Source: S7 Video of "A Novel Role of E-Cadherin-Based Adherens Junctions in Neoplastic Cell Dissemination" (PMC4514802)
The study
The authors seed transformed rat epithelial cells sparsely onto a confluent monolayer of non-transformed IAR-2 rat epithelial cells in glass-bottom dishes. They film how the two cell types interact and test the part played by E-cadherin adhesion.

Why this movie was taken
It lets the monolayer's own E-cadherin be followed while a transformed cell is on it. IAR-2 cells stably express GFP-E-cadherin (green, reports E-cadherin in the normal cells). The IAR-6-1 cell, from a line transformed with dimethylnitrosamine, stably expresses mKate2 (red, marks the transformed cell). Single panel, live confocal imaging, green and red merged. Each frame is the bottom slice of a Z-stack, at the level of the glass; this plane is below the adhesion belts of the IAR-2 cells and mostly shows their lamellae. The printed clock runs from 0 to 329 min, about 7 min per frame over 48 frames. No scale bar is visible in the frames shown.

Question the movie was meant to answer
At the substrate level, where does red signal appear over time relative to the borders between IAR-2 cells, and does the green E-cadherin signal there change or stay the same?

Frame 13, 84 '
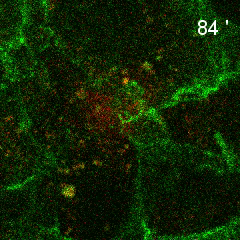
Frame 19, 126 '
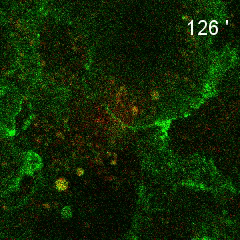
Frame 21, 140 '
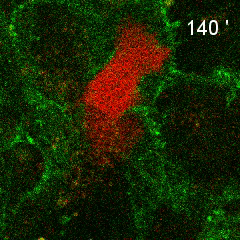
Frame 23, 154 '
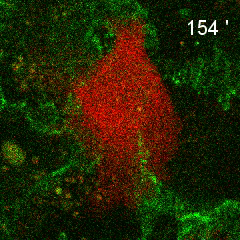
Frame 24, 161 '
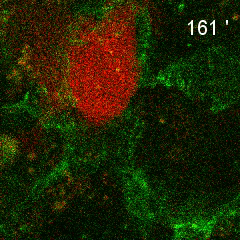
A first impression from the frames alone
Entry is abrupt and its first process is bright and thick, whereas many later extensions start as dim lobes. For about 126 min mKate2 stays dim and soft-edged beside the junction. Within two frames it becomes a bright, blunt, sharp-edged process that has already more than doubled between 133 and 140 min. Later advances (175, 196, 238, 287 min) often begin as dim, even lobes, with the bright body following or the lobe withdrawing. Entry and later exploration may therefore use different mechanics: perhaps a pressure-driven push of cell body through a small gap first, then thin actin-driven lamellae. With 7 min sampling, a thin precursor between frames could have been missed.

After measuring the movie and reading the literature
Cell entry already carries a dim leading lobe
When the one filmed transformed cell breaks through to the glass its red signal jumps within one 7-minute frame, but that first frame already shows a dim lobe beside the bright core, so the movie gives no sign that entry and later spreading work differently, although it cannot show which part came first.

Two things cannot be tested here: which part of the cell arrived first between 126 and 133', and what drove it. The movie has one slice, 7-min steps and no actin, myosin or membrane marker.

The first reader saw red haze linger beside a junction for two hours, then a bright blunt process at the glass, whereas later extensions looked dim. The suggestion was two kinds of mechanics.

The abruptness is real in this one cell. Red area above 90 grey levels is 70 px or less in frames 1-19 and 1,553 px in frame 20, without saturation.

The contrast with later extensions is not supported. The first reader was not shown frame 20 (133'). In it a bright core of 1,037 px already has a dim lobe beside it, 1,100-2,593 px after removing the core's rim, depending on threshold. A fixed box in the lobe rises from 40 to 94 in one interval. Two lobe edges are about as sharp as the core's; a third is softer. A caution: equal boxes in earlier haze reached 70-74, so the lobe could in part be cell just above the plane. My first comparison with later lobes was circular and is withdrawn.

Two other invasion movies were opened, and both show a dim front ahead of the bright body. In S6, a side view, the near-glass signal first runs beyond the body at 60', when it is still weak, and a brighter stalk forms at 65-70'. In S5 dim branches spread from 160 to 180' before the bright body arrives at 185'. Against this, S5 shows a bright round spot at 150-155' where the branches start; similar discs at 0 and 105' led to nothing. The dominant-negative E-cadherin cell in S10 does not enter in the frames viewed.

The simplest reading, an inference, is that a soluble dye in one optical slice is bright where the cell fills the slice and dim where it is thin or partly out of plane. A small focus change at frame 20 is possible but cannot create the lasting spread. A brief pressure-driven push is not excluded.

The source paper prints these frames in Fig 5B, dim lobe visible, and describes break-through followed by spreading; Fig 4 describes pseudopod first, then body. In tumour-endothelium work thin actin-rich protrusions cross junctions first, and passage and flattening follow (PMC10238207). IAR-6-1 cells extend and retract flat actin-filled lamellipodia on plain substrate (PMC11083118). What holds is already reported; the two-mechanics idea is untested, and the observation offered for it fails at frame 20.

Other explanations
1. Two mechanics: pressure-driven blunt entry, then actin-driven lamellae (first reader). For: onset within one frame, blunt bright core, the round spot in S5 at 150-155'. Against: dim lobe at the first entry frame (1 of 1), dim branches in S5, thin foot before the stalk brightens in S6. No marker for actin or myosin, so not excluded. About 0.08.
2. Focus or stage shift makes the jump. For: green contrast falls at frame 20; the S5 spot brightens and fades before entry (bright at 0 and 105', dim at 70 and 140'). Against: fine green texture falls only from 8.51 to 7.89, lateral shift is 0-0.4 px, and the red area goes on growing to 154'. As sole cause about 0.05; as contributor plausible.
3. Dim lobe at 133' is still out-of-focus cell above the plane. For: it overlaps the old haze, earlier haze reached 70-74 in an equal box, and one lobe side is soft (8.2 px). Against: the same box rises from 40 to 94 in one interval and two sides are as sharp as the core. About 0.12. If so, the lobe says nothing about how the front enters, and the two-mechanics idea is untested rather than contradicted by S7.

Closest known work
Nearest: PMC4514802 (source, opened): same cell and frames; abrupt break-through, and in Fig 4 pseudopod first, spreading, then body. Left as new: only that frame 20 has two grey levels, already visible in print.
PMC10238207 (opened, passages): MDA-MB-231 on endothelium over collagen; thin actin-rich protrusions poke through junction gaps first with pulling, later pushing as the body passes, then flattening. Same staged order; differs in cell types, gel, actin label and measured forces. It also describes different force directions at early and late stages, so a staged change of mechanics is itself known there.
PMC11083118 (opened, passages; IAR-6-1 line on flat substrate): cells extend and retract flat actin-filled lamellipodia. Fits the later lobes; no monolayer entry in the passages read.
PMC6433661 (opened, passages): electron microscopy of tumour cells crossing brain endothelium; no time order of fronts.
PMC9337749 and PMC7588466 (not opened, abstracts only): bleb-driven migration in general.

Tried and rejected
Equal dim grey level at entry and later as proof of one class: withdrawn as circular, since the dim class was set by thresholds; replaced by rim-free areas and fixed boxes. Boxes on later lobes were placed by eye, and some missed (15, 40, 43), so they give only a range. Dim area of 2,820 px included the core's blurred rim; the rim-free figure is 1,100-2,593 px. Focus or drift as sole cause: rejected. Origin of new bright area: 63% of frame 20's new bright area lay on old haze, so it cannot test order at entry. Edge width as classifier: later lobes 4-27 px, poor fits for frame 19 haze and frame 21 lobe. S6 fixed-threshold bright and dim counts at glass level: body blur passes the threshold before entry, so lateral extent was used instead.

